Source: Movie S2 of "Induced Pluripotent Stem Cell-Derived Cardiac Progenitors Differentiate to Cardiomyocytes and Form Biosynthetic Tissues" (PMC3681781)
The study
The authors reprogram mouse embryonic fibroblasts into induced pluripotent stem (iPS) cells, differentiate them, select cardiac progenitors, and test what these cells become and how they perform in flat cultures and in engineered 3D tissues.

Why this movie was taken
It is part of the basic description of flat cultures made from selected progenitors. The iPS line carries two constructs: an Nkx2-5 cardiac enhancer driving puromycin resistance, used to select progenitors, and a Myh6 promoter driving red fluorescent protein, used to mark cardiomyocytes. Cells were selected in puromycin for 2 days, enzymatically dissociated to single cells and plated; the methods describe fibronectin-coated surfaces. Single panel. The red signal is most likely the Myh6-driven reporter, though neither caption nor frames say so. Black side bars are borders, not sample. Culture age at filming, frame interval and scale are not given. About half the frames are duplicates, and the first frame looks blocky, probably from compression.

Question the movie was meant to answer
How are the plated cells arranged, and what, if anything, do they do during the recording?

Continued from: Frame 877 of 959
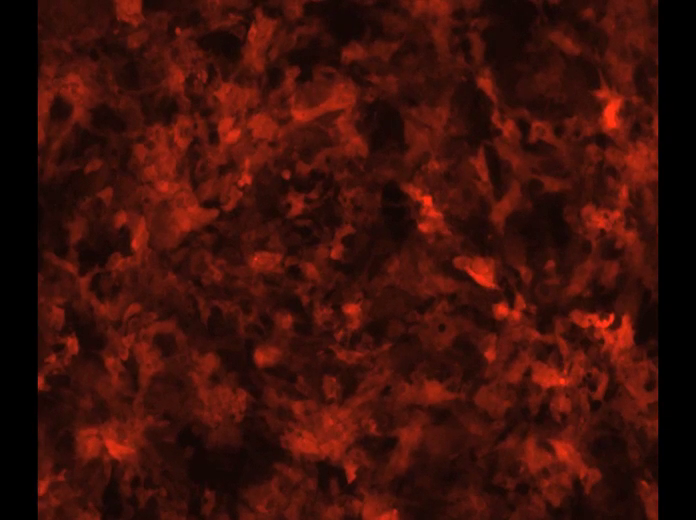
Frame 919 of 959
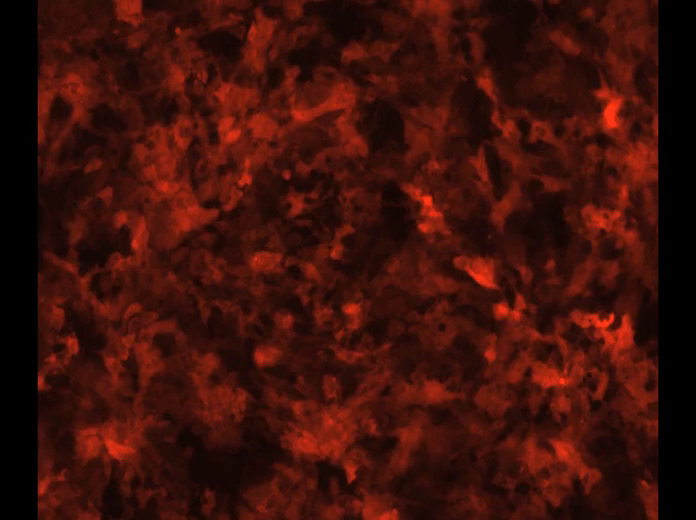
The layer beats once, at about frame 893, 38 frames after the previous beat. A slight displacement on the slit's side comes first, with the far corner again drawn backwards before the whole layer moves, so the leading side has stayed the same. The cells are back in place by about frame 897.

The curved boundary inside the wedge blurs after the beat and is visible again by the end, in the same place relative to the wedge's outline. Its contrast follows the video's recovery after movement, so it gives no evidence of the cells tilting or thickening. The boundary itself remains, and could still be a nuclear region or two pressed cells. Contacts and spacing between beats are unchanged.

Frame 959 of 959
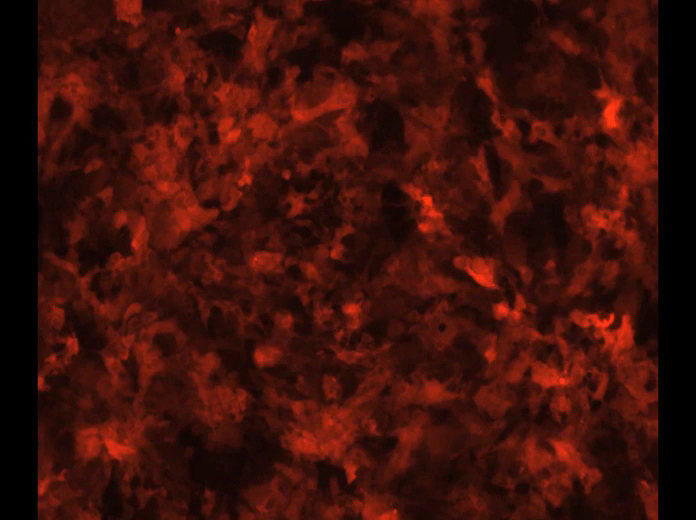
The layer beats once more, at about frame 927, 34 frames after the previous beat, then rests until the recording ends just before another would be due. The wedge-shaped area is drawn toward the slit and returns, as in the other beats, and the slit shows no lasting change in size.

The layer ends as it began, a crowded, attached sheet of mostly reporter-positive cells without common alignment, probably Myh6-expressing muscle. It contracts in a shared, fairly regular rhythm, with the slit's side leading and the far corner following, apart from one pause of about three cycles. The selected progenitors have therefore formed muscle that is excitable, contractile and mechanically joined. The common timing makes electrical coupling likely, but only calcium or voltage recording would prove it and locate the pacemaker.

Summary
Cardiomyocytes in the plated layer beat together. In brief, repeated contractions, cells across the whole field move and return within about 4-10 frames. The bright wedge-shaped reporter-positive area moves most, toward the nearby slit, by about a tenth of its length; most cells move about a fiftieth of that length. Neighbouring regions move in different directions and the field as a whole hardly shifts, so this is contraction and not a moving dish.

About 25 beats occur. After a first one near frame 10, partly hidden by poor encoding, they begin at about frames 45, 83, 121, 155, 187, 225 and 263, stop for about 110 frames, and resume from 373 to 927. Intervals are mostly 32-38 frames, with one of 28. About one file frame in four is a distinct image, so timing is good only to about four frames, and differences in apparent beat size come largely from when a beat was caught.

In cardiomyocytes generally, spontaneous excitation releases calcium, sarcomeres shorten, and junctions and adhesions carry the force. Here the layer returns to rest after each beat and stays attached throughout, while the reporter fades by only about 3%.

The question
The movie answers most of it. The cells form a crowded, nearly continuous layer of irregular and spindle-shaped cells without common alignment, mostly reporter-positive (frames 323, 519, 725 and 959). The dark patches remain unexplained.

During the recording the layer contracts in a shared, fairly regular rhythm. The variable intervals and the pause make fixed-rate pacing unlikely, and no stimulus is mentioned, so the beating is probably spontaneous. Beats caught partway (about frames 187, 443, 477, 583 and 751) show the same order each time: cells on the slit's side move first, the wedge is intermediate, and the far corner beyond the wedge is last. Common timing across distant regions makes electrical coupling likely but does not prove it. The rate in seconds is unknown.

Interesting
1. The rhythm pauses between about frames 263 and 373, close to three cycles. All regions fall silent together, with no movement above about a twentieth of a beat, and the reporter keeps fading slowly, so a frozen stretch of video is unlikely. A pacemaker may have paused, or two impulses may have failed to reach this field; the near-whole number of cycles fits the second but could be chance. I am confident of the gap, not its cause. Timestamped voltage or calcium imaging over a wider field would separate these.

2. The far corner is first pulled the opposite way, then joins the beat, and it also relaxes last. This probably reflects still-relaxed cells being stretched by neighbours that shorten first, as excitation spreads from the slit's side. The order is reproducible before and after the pause, but in human iPS-derived cardiomyocyte sheets contraction did not always follow the order of excitation (PMC7511828). Faster voltage or calcium imaging would show the electrical path, and blocking gap junctions would test coupling.

3. At each beat the wedge shortens by about 3% and widens by about 3% as it is carried along, and areas about a cell across elsewhere are compressed or stretched by roughly 5%. Brightness hardly predicts how far a region moves, so bright and dim cells may both contract, or dim ones may be dragged. Traction force microscopy with staining for sarcomeric, smooth muscle and endothelial proteins would identify the force-generating cells and the dark patches.

